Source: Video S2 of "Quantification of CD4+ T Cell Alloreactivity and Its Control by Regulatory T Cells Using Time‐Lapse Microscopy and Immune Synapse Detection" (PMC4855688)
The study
The authors mix CD4+ T cells with dendritic cells (DCs) from a genetically different (allogeneic) donor in a dish, film them, and measure how long individual T cells stay in contact with DCs. They compare T cells from mice with different transplant histories or treatments.

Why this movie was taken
It shows the assay with T cells from CBA Foxp3-GFP mice that had rejected a B6 heart graft. Splenic CD4+ T cells were taken 14 days after transplant and mixed 2:1 (2 × 10^5 to 1 × 10^5) with bone marrow-derived DCs from B6 CFP mice, the donor strain, in a flat-bottomed chamber at 37°C. DCs are large and blue (CFP; cyan on screen), Foxp3− effector T cells are colorless, and Foxp3+ regulatory T cells are green (GFP). Polarized light, GFP and CFP images are overlaid in a single panel. ×20 magnification, one image every 20 s for 40 min; no clock or scale bar is visible.

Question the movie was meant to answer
How do T cells from mice that have rejected a graft move around and contact donor-strain DCs, and how long do individual contacts last?

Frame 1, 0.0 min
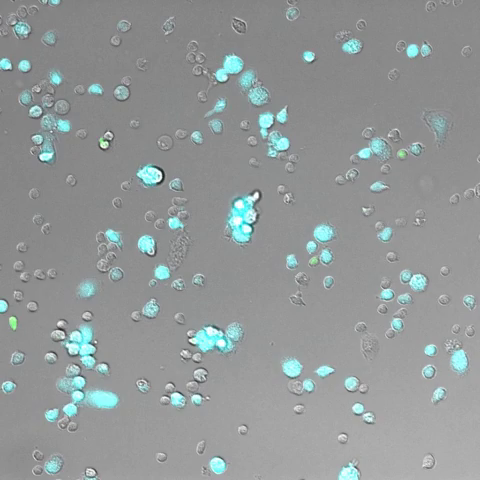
This dish rebuilds the meeting that drives graft rejection: CBA CD4+ T cells scanning dendritic cells that carry donor B6 MHC class II. T cells normally crawl over DCs, sampling MHC-peptide complexes with their receptors. In other work, a weak match lets the T cell move on within minutes, while strong recognition raises calcium, tightens LFA-1 binding to ICAM-1 and halts it in a longer-lived synapse. These mice have rejected a B6 heart, so their spleens are probably enriched in primed, donor-reactive effectors. The movie tests how such cells search and how long they hold on.

At the start, the CFP+ DCs are already heterogeneous: some are rounded, some ruffled or drawn out, and several are packed into clumps. The small, unlabelled Foxp3− cells are scattered singly or lie against DCs, in places several around one DC. Most are round, though a few tapered cells look polarised for crawling. Foxp3-GFP+ regulatory cells are rare, only about four; one is elongated away from any DC, while another sits beside CFP+ cells. The large, granular, spread cells with little CFP are probably macrophage-like cells from the marrow culture. Touching now could be recognition or simply settling together; only persistence will separate them.

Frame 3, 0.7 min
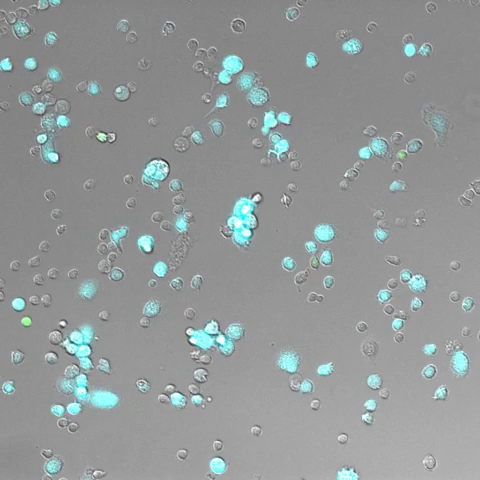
The T cells now sort by attachment more than by searching. Most unattached Foxp3− cells, some loose CFP+ DCs and the lone Foxp3-GFP+ cell shift the same way by about one to two cell widths, while spread cells and large DC clumps hardly move. Such a shared direction suggests gentle flow carrying weakly attached cells, so this displacement should not be counted as crawling. The Foxp3-GFP+ cell also rounds up as it travels, which weakens the idea that its earlier elongated shape meant active migration.

T cells gathered beside several DCs largely keep their places, so they are being held, probably through integrin–ICAM adhesion; 40 s is too short to show antigen recognition. The DCs are active partners: one reshapes and extends a process among neighbouring T cells, and another puts out branched projections toward cells beside it. Actin-driven probing of this kind would enlarge the surface available for contact, whereas drift may also bring cells together by chance.

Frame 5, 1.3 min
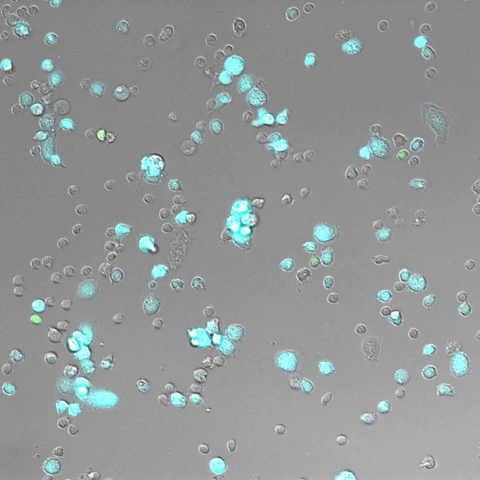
The gentle flow now works as a crude test of adhesion, separating cells that are truly held from cells that only touch. Most solitary Foxp3− cells again travel about two cell widths in the shared direction. One slides beneath a CFP+ DC more slowly than its free neighbours but does not stop, so it is at most weakly bound. By contrast, the T cells grouped around several DCs largely stay in place, even where a DC withdraws its trailing process and becomes compact. Their hold therefore does not depend on that extension, and probably rests on adhesion to the DC or the substrate.

The Foxp3-GFP+ cells differ too. The one among CFP+ DCs rounds up from a tapered shape yet stays, while the free one lags behind a round CFP+ cell that drifts up beside it. Such a meeting is transport, not chemotaxis. No contact is yet old enough to imply antigen-driven arrest.

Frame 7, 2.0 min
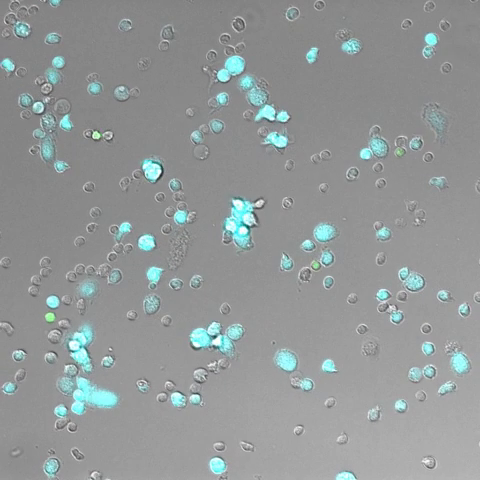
The T cells now show how crowding around a DC can build up without attraction. Foxp3− cells carried by the flow slow as they reach a ruffled cell held against a CFP+ DC, and they close up into a short row behind it. Only the first of these cells is near the DC, so the row is probably a queue rather than recruitment.

The DCs keep probing, but reach does not guarantee grip. One spreads fine, spiky processes while a T cell just below slips away at about the speed of the free cells, so at least that touch was brief.

The free Foxp3-GFP+ cell becomes pointed, then rounds up, while travelling at the same pace as the round CFP+ cell, with a gap between them. Its cytoskeleton is therefore active even as it is carried, so rounding alone does not show that it cannot crawl. Another Foxp3-GFP+ cell, between two Foxp3− cells, shifts slightly against the drift, which flow cannot explain and probably reflects its own movement.

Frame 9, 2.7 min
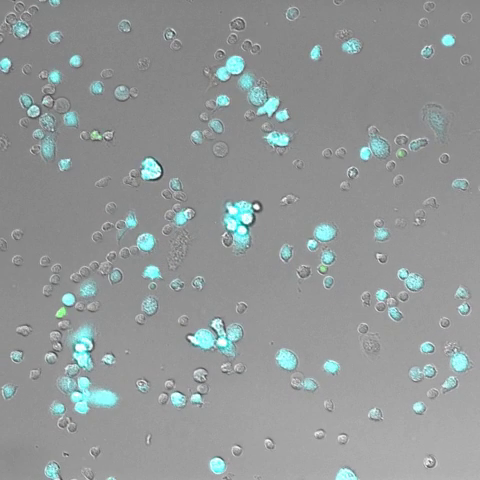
T cells are now meeting DCs in two ways: some are delivered by the flow, while others seem to stay in touch as the contact moves. Three Foxp3− cells creep toward a large round CFP+ DC until the first is up against it. They advance more slowly than free neighbours, so weak adhesion probably brakes them, but only the leader appears to have access to the DC surface.

A better sign of holding is the Foxp3− cell beside a DC that stretches out and then gathers its body forward. It shifts by about the same amount as the DC, less than half as far as unattached cells, suggesting a tether that survives the DC's reshaping.

The Foxp3-GFP+ cell among DCs slides around the edge of one while staying against it and leaving a ruffled Foxp3− neighbour behind. That could be surface scanning, though flow may assist. The free Foxp3-GFP+ cell becomes pointed again and lags behind the drifting round CFP+ cell, consistent with some drag on the substrate.

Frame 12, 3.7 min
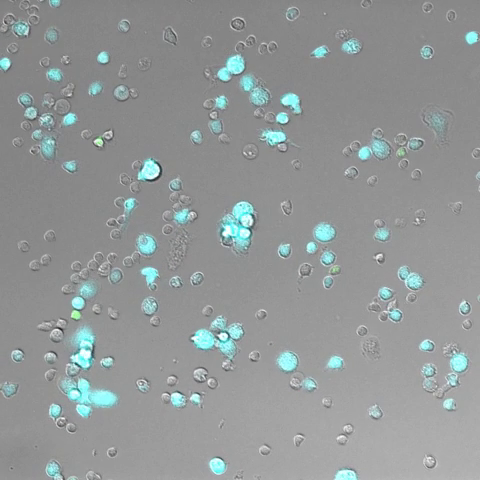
T cells are now using the shelter of DCs to do more of their own moving, while adherent DCs reshape around them. One DC moves its cell body away from its trailing process and becomes long and thin, with about four Foxp3− cells close along the same side. Free neighbours keep travelling, so these cells are being slowed or held, and the extended flank gives several of them access at once. Beside the large ruffling DC, one Foxp3− cell shifts along its edge while another stretches out and rounds up again below, across the flow; this looks like active scanning, though jostling could contribute.

The Foxp3-GFP+ cell among DCs elongates and passes around the lower edge of its DC, so its contact seems mobile rather than arrested. The freely drifting one rounds up again and closes the gap to the round CFP+ cell, which has slowed; that meeting could still be flow-driven.

Contact does not anchor every DC: an angular one leaves its clump at about drift speed.

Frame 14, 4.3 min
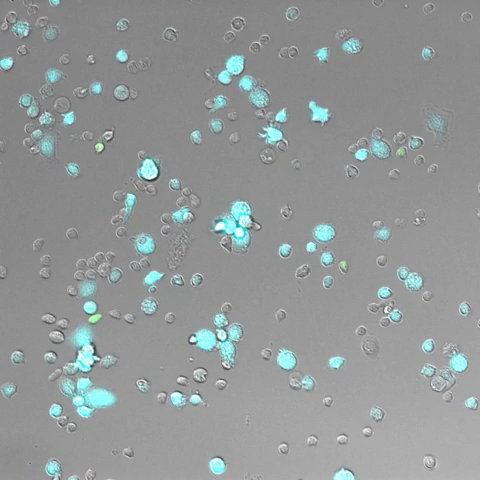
T cell contacts now diverge: some survive DC reshaping, while one Foxp3-GFP+ contact appears to end. The spiny DC stays in place as it withdraws a long process that pointed downstream and raises dendrites on the opposite side, yet the Foxp3− cell beneath stays at its edge while free cells travel nearly two cell widths. Adhesion probably holds it, without yet showing antigen-driven arrest.

The Foxp3-GFP+ cell that rounded its DC lengthens and moves partly across the flow, opening a gap. This supports brief surface scanning, though drift may help detach it. The other free Foxp3-GFP+ cell elongates and passes the slower round CFP+ cell, so their meeting has not stopped it.

Two Foxp3− cells below the large ruffling DC stretch out, and unlabelled cells at the central clump become pointed, one projecting outward. Such polarity suggests actin-driven crawling or probing rather than arrest. The DC that left its clump turns star-shaped while outpacing many free cells, so its projections are not anchoring it.

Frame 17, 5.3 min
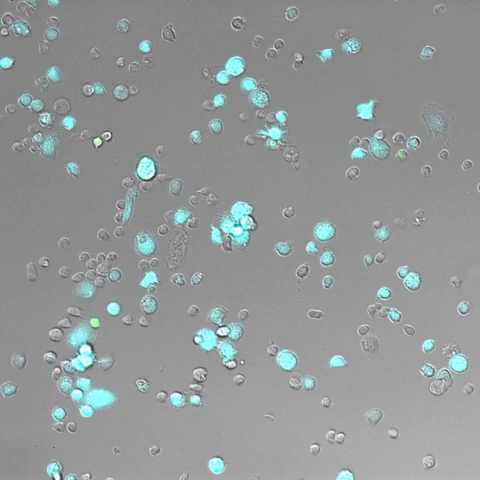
T cells around anchored DCs now split into holders and passers. Beside the DC with a Foxp3-GFP+ neighbour, three Foxp3− cells and that Foxp3-GFP+ cell barely move while free cells travel about two cell widths. These are among the steadier contacts here, though substrate adhesion could contribute. By contrast, three Foxp3− cells near another DC slide on together, one becoming pointed, and the cell above the large ruffling DC moves away.

The spiny DC pushes processes down toward the Foxp3− cell at its lower edge, which stays, so the DC is probably enlarging that contact. A DC in the lower clump flattens and widens while a nearby T cell leaves: spreading alone does not capture it.

The Foxp3-GFP+ cell beside the round CFP+ cell stops and rounds up while that cell drifts ahead, so it probably has its own grip, perhaps on the clump below. The one that left its DC is carried off at drift speed, confirming detachment.

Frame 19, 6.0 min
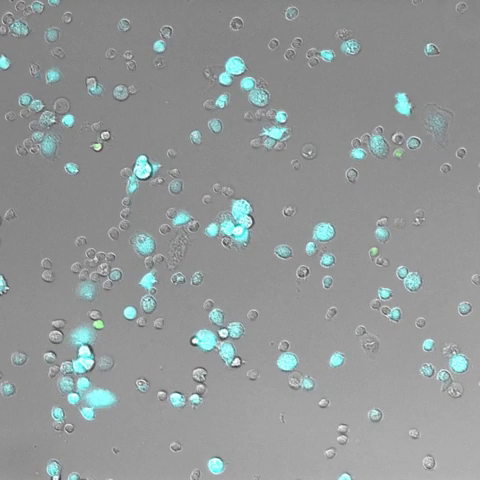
T cells are now showing which pauses depended on a DC. The long DC shortens toward its rounded neighbour, yet the Foxp3− cells along its flank do not follow. They creep into the space it leaves, still slower than free cells, so their slowing probably came from the substrate or crowding rather than a firm DC bond.

The spiny DC keeps rebuilding its processes, ending broad, with a Foxp3− cell closing in on one side and another at its opposite lower edge. Nearby, the three Foxp3− cells around the DC beside a Foxp3-GFP+ cell stay put. Two drifting Foxp3− cells reach a small anchored DC, starting new contacts whose duration can be tested.

The Foxp3-GFP+ cell that left its DC pauses, then moves across the flow, so I was too quick to call it simply carried. The one near the lower clump stays as the round CFP+ cell drifts on, supporting its own grip.

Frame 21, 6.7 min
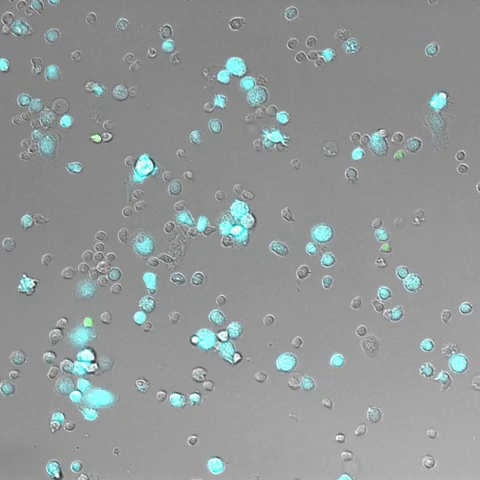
T cells now give their clearest sign of active crawling: the Foxp3-GFP+ cell near the lower clump moves about one cell width against the flow, up to the edge of a spread DC, while its Foxp3− neighbour is carried the other way. Flow cannot explain this, so the cell probably has both grip and actin-driven traction. Another Foxp3-GFP+ cell moves partly across the flow and arrives below a small CFP+ DC, leaving its Foxp3− neighbour behind. This is a new encounter, not yet arrest.

The two Foxp3− cells newly arrived at the small anchored DC nearly stop there while free cells keep travelling; a third closes in behind. The three around the DC with a Foxp3-GFP+ neighbour also hold, the top one shifting along the DC, as in a mobile contact.

DCs reposition too. One leaves the central clump against the flow, and the drifting star-shaped DC reaches the large spread cell and rounds up as that cell narrows.

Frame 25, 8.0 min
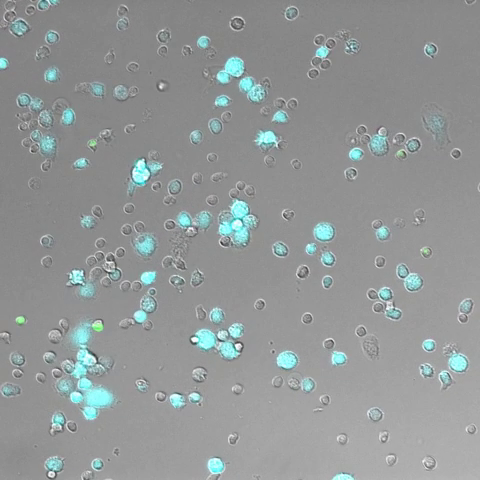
T cells now show a contact that drift alone explains poorly. At the left, a small CFP+ DC and a Foxp3− cell travel together, faster than nearby single cells; the T cell swings from the DC's front to its upper side, loses its taper and stays touching. Adhesion probably couples the pair while letting the contact slide, without yet proving antigen recognition.

Five Foxp3− cells now crowd closely around the small upper DC, which shifts slightly against the flow into them. The flow delivered them, but DC movement probably helped close the contacts. The cells around the DC with a Foxp3-GFP+ neighbour still largely hold.

Other bonds fail quickly. The Foxp3-GFP+ cell below its small DC leaves at drift speed, so that encounter was only a brief touch. The DC docked on the large spread cell is swept out of view, so its docking was brief too. Near the lower clump, the crawling Foxp3-GFP+ cell turns back along the spread DC's edge, now with the flow but more slowly than free cells, consistent with scanning.

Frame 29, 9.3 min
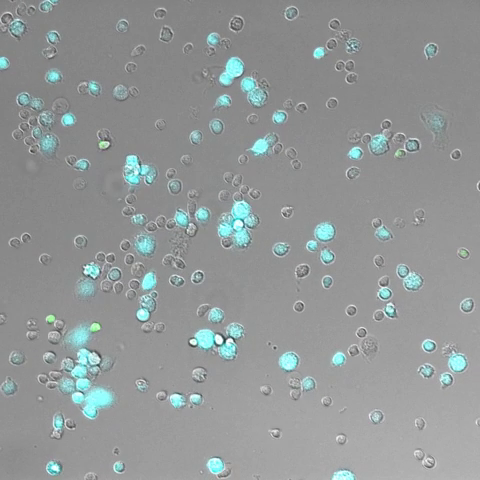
T cells are now failing the persistence test at the small upper DC. Of the five Foxp3− cells crowded around it, most have moved on downstream while the DC stays almost in place and rounds up. Those contacts lasted only minutes, so the crowd was probably a short-lived, flow-fed pile-up rather than stable synapses.

The pair travelling together at the left also loosens: the Foxp3− cell slips behind as the DC outpaces it, so I overstated adhesive coupling. Its DC then slows behind a row of Foxp3− cells queued at an anchored DC, where another T cell stretches between two DCs.

By contrast, the Foxp3-GFP+ cell and several Foxp3− neighbours still hold at their shared DC, even as cells along its top rearrange. Two single Foxp3− cells elsewhere also remain against the DCs they touched at the start, so some effector contacts outlast nine minutes. The spiny DC gathers its processes into a single tail, with an unlabelled cell pressed to its opposite side. The Foxp3-GFP+ cell paired with a ruffled unlabelled cell lengthens and rounds up again without leaving it. That pair has kept its place since the start while free cells streamed past, which suggests grip on each other and on the substrate.

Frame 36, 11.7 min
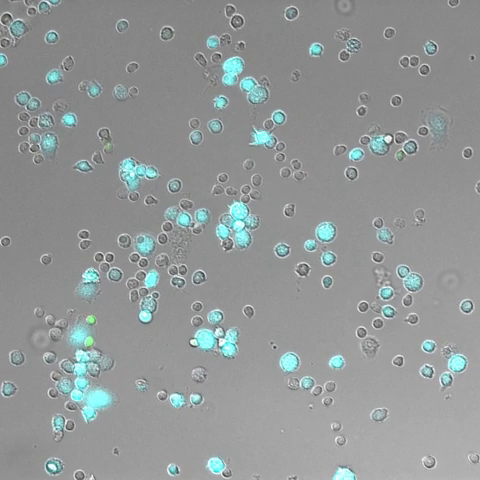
Two Foxp3-GFP+ cells now share the spread DC near the lower clump, but they got there differently. The crawler works down the DC's edge, across the flow, by a little over one cell width, supporting active scanning; it has stayed near this DC for about five minutes. The second drifts in, slows and nearly stops at the upper edge, so it probably gains grip there. In other work Tregs gather on DCs and limit their stimulation of effectors, but nothing here tests that.

Foxp3− contacts still turn over quickly. One T cell passes from one side of a DC to the other and departs tapered, while that DC becomes spindle-shaped. The T cell stretched between two anchored DCs pulls free, and a drifting DC docks there.

The DC with a Foxp3-GFP+ neighbour keeps that cell while some T cells along its top change places. The Foxp3-GFP+ cell beside the ruffled cell stays but dims abruptly. The Foxp3-GFP+ cell at the shared DC dims as well, just as outlines sharpen across the field, so a focus change explains this better than leakage from one cell. The spiny DC replaces its single tail with several dendrites.

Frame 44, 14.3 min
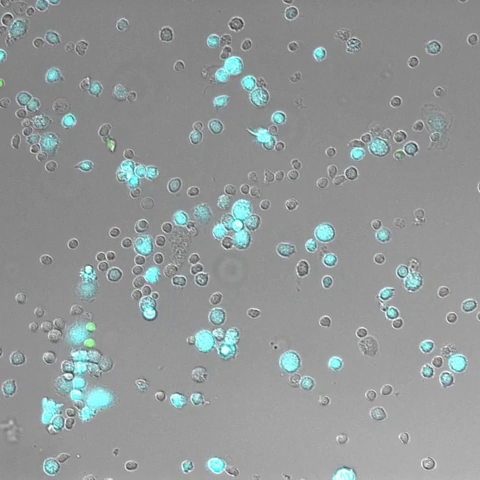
The two Foxp3-GFP+ cells at the spread DC now hold rather than travel. The crawler barely moves and the newcomer slips slightly down toward it, both rounded, while free cells drift several cell widths. The crawler has therefore shifted from scanning to near-arrest. Adhesion to the DC or substrate would explain this, without requiring donor recognition. The Foxp3-GFP+ cell beside the DC with the rearranging T cells also stays, extending an association first noted as steady about nine minutes ago, even as its Foxp3− neighbours keep changing position.

The flow still supplies new encounters. A large, lobed CFP+ DC travels in at about drift speed and slows only on reaching the lower clump, so its arrival is probably delivery rather than migration. The spiny DC gathers several dendrites into one long process, with an unlabelled cell still pressed against it.

The Foxp3-GFP+ cell that dimmed regains some signal as it becomes pointed, so leakage now looks less likely than a focus or shape change.

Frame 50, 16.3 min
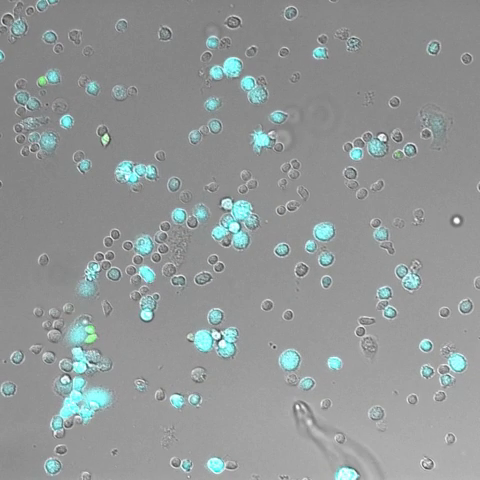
T cells are still interacting with DCs, and both subsets include long holders. On the spread DC near the lower clump, the Foxp3-GFP+ pair hold their places for most of the interval. Late on, the crawler lengthens and shifts back up until the two touch. "Near-arrest" therefore overstated it: the crawler is held but still motile, with no sign of a fixed synapse. Over the same period, a Foxp3− cell passes slowly along the DC's upper edge, then speeds away and becomes tapered, so proximity alone did not retain it. Two other Foxp3− cells, by contrast, still sit against the DCs they touched at the start, more than 16 minutes ago.

Another Foxp3-GFP+ cell enters with the flow and slows sharply on reaching a small CFP+ DC: a new contact, probably braked by adhesion. The Foxp3-GFP+ cell that had dimmed is bright and pointed again and has now been with its ruffled partner for about 16 minutes, which argues further against leakage.

The DCs keep remodelling. The spiny DC replaces its long process with short radial dendrites, and the lobed arrival packs into the lower clump, suggesting DC–DC adhesion.

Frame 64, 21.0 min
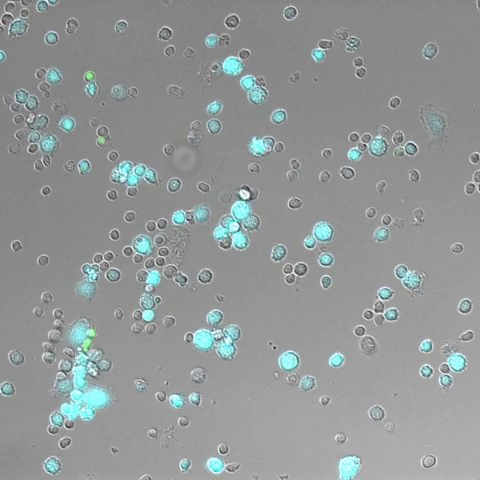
T cells continue to split into brief scanners and long holders, and two DCs now probably die. Between about 19 and 21 minutes, two small CFP+ DCs in the upper group lose nearly all their CFP and become colourless, granular remnants. Neighbouring DCs keep their signal, so this fits membrane rupture and loss of cytosolic CFP, not bleaching. A Foxp3− cell had touched each; one moves off over the adjacent large DC and the other stays. Touching does not show killing; spontaneous or light-induced death is at least as likely.

A Foxp3− cell that had held one DC for over 20 minutes slides round it and leaves within a minute, just as another T cell drifts in. Even a long contact is therefore reversible. The newly arrived Foxp3-GFP+ cell slides past its DC within about two minutes, travels downstream more slowly than free cells and moves over the top of another DC, as in serial sampling assisted by flow. The Foxp3-GFP+ cell among the rearranging T cells still holds, nearly 16 minutes after that association first looked steady. At the spread DC, the crawler lengthens toward the lower clump, so it remains held but motile.

A Foxp3− cell wedges between two anchored DCs for about four minutes, changing shape. Meanwhile, a Foxp3-GFP+ cell stays with its unlabelled partner, showing that persistence is not unique to DC contacts.

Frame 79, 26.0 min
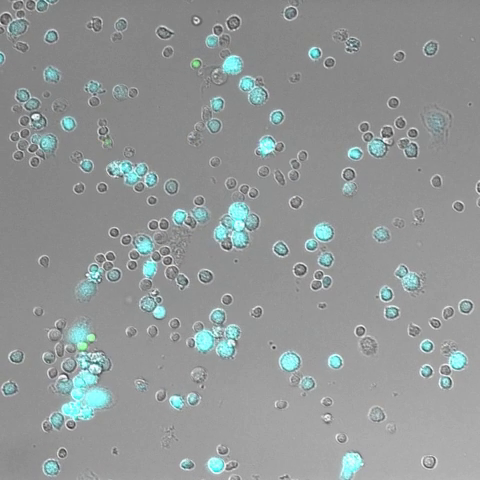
T cells mostly let go of DCs in this interval, while a few long contacts hold. The Foxp3-GFP+ cell on top of a DC leaves within a minute, travels steadily with the flow, then nearly stops beside the large round DC and the colourless remnant next to it. Its apparent serial sampling therefore now looks mainly like delivery between brief touches. Foxp3− cells also leave two anchored DCs on the lower right, which stay put; weak or low-affinity adhesion would explain this.

On the spread DC, the two Foxp3-GFP+ cells separate slightly and round up but remain, about 19 minutes after the crawler first arrived there. A Foxp3− cell still occupies the gap between two DCs, and another lodged between a large DC and a smaller one has barely moved for about ten minutes.

The Foxp3-GFP+ cell among the rearranging T cells shifts at about 21.5 minutes, climbing round the edge of the smaller DC at its side. It stays pressed to that DC while its GFP fades below clear detection by about 26 minutes. Its outline never leaves, so the contact outlasts the signal; a change of height or slow loss of GFP could explain the fading. The Foxp3-GFP+ cell with an unlabelled partner dims again and turns ragged, so cell damage, which I had nearly dismissed, is possible again.

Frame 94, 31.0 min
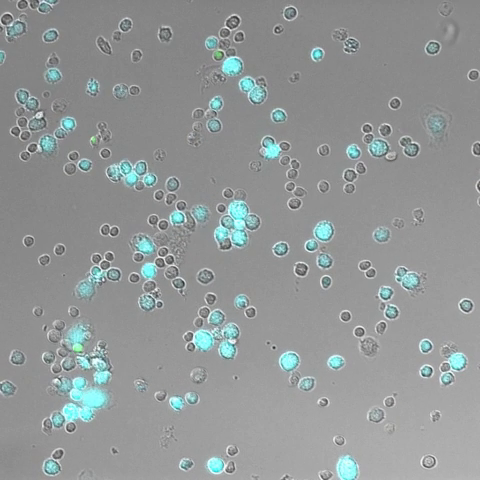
T cells keep turning over at DCs, but one Foxp3-GFP+ cell on the spread DC holds on while its companion probably ruptures. Both stay until 30.3 minutes, when the upper one loses nearly all its GFP within 20 s. Its rounded body remains at the same edge of the DC, now granular and unlabelled, and its partner stays bright. Detachment, lost focus and bleaching therefore fit poorly, and sudden GFP leakage through a damaged membrane fits best; nothing shows the cause. That cell had stayed on the DC for about 18 minutes. The remaining cell, apparently the crawler, has stayed for about 24 minutes, held but not necessarily by donor antigen.

The Foxp3-GFP+ cell delivered earlier drifts into the pocket between the large round DC and a smaller one and stays for over two minutes, so crowding and adhesion probably both brake it. Several Foxp3− cells likewise accumulate against the upstream side of a four-DC cluster, while a round DC breaks from its neighbour and drifts past.

The ragged Foxp3-GFP+ cell brightens, changes shape and shifts against the flow, making death less likely. The colourless DC remnant beside the large round DC collapses further, supporting its death.

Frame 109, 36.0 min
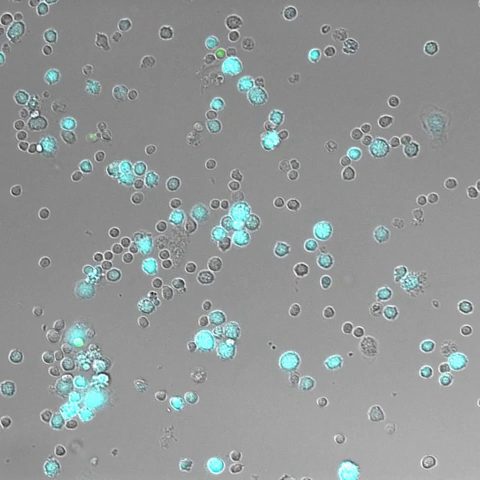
T cells still show both extremes: one Foxp3-GFP+ contact continues while many Foxp3− cells merely queue or pass. The apparent crawler has now stayed with the spread DC for about 29 minutes, creeping up onto its body and largely across the flow, so it is held but still motile. The body of its former companion still sits at the DC's edge without GFP, which supports leakage over detachment. The Foxp3-GFP+ cell between the large round DC and its smaller neighbour also stays, now over seven minutes, while Foxp3− cells above it rearrange. Selective adhesion is possible, though its pocket also shelters it.

The round DC that broke from its neighbour loses most of its CFP as it drifts and turns pale and granular by about 34 minutes. It is probably a third dying DC, already detached and losing its contents over minutes.

Foxp3− cells slow and fill the upstream gap between two DC groups as a loose chain; only the end cells touch DCs, so this is probably flow-fed crowding. By contrast, a star-shaped DC compacts and moves about one T cell width toward another DC, and a Foxp3− cell at its side appears to move with it, suggesting a tether.

The Foxp3-GFP+ cell with unlabelled partners repeatedly brightens and dims. Leaked GFP would not return this way, so changing shape or focus fits better.

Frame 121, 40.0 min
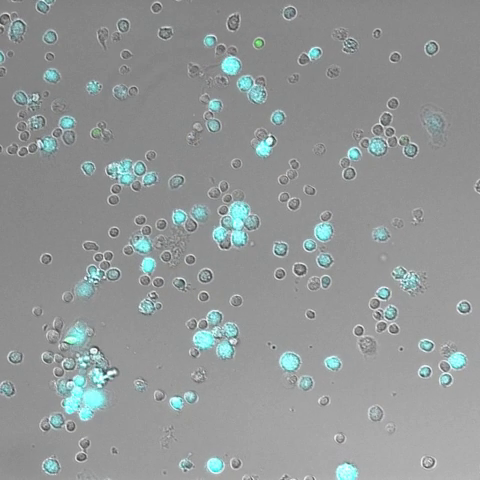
T cells end the movie with some letting go and others still attached. The Foxp3-GFP+ cell in the pocket by the large round DC climbs out across the flow from about 38 minutes, then travels at roughly drift speed. Its stay of nearly ten minutes therefore ended, probably through its own movement followed by transport. The apparent crawler stays round on the spread DC until the last minute, then stretches into a spindle along the DC's body and shifts about one cell width against the flow. That contact, about 33 minutes old, is cut off by the recording, and looks mobile rather than fixed. A Foxp3− cell beside a faint CFP+ DC is also still there, having stayed from the first frame to the last, so long contact is not special to Foxp3+ cells.

The Foxp3− chain thins as cells slip beneath the downstream DC, supporting a flow-fed queue, though three stay beside a small DC. Elsewhere, Foxp3− cells slide over one DC's top and two reach another. A ruffled DC in the lower clump throws out lobes, then a CFP-poor projection within a minute; an actin-driven veil and a membrane bleb look alike here.

Overall, Foxp3− contacts range from under a minute to the full 40 minutes. The share of CFP-poor cells holding still rises from about a quarter early on to nearly half, so adhesion or crowding grows, while drift inflates apparent motility. Donor specificity remains untested.

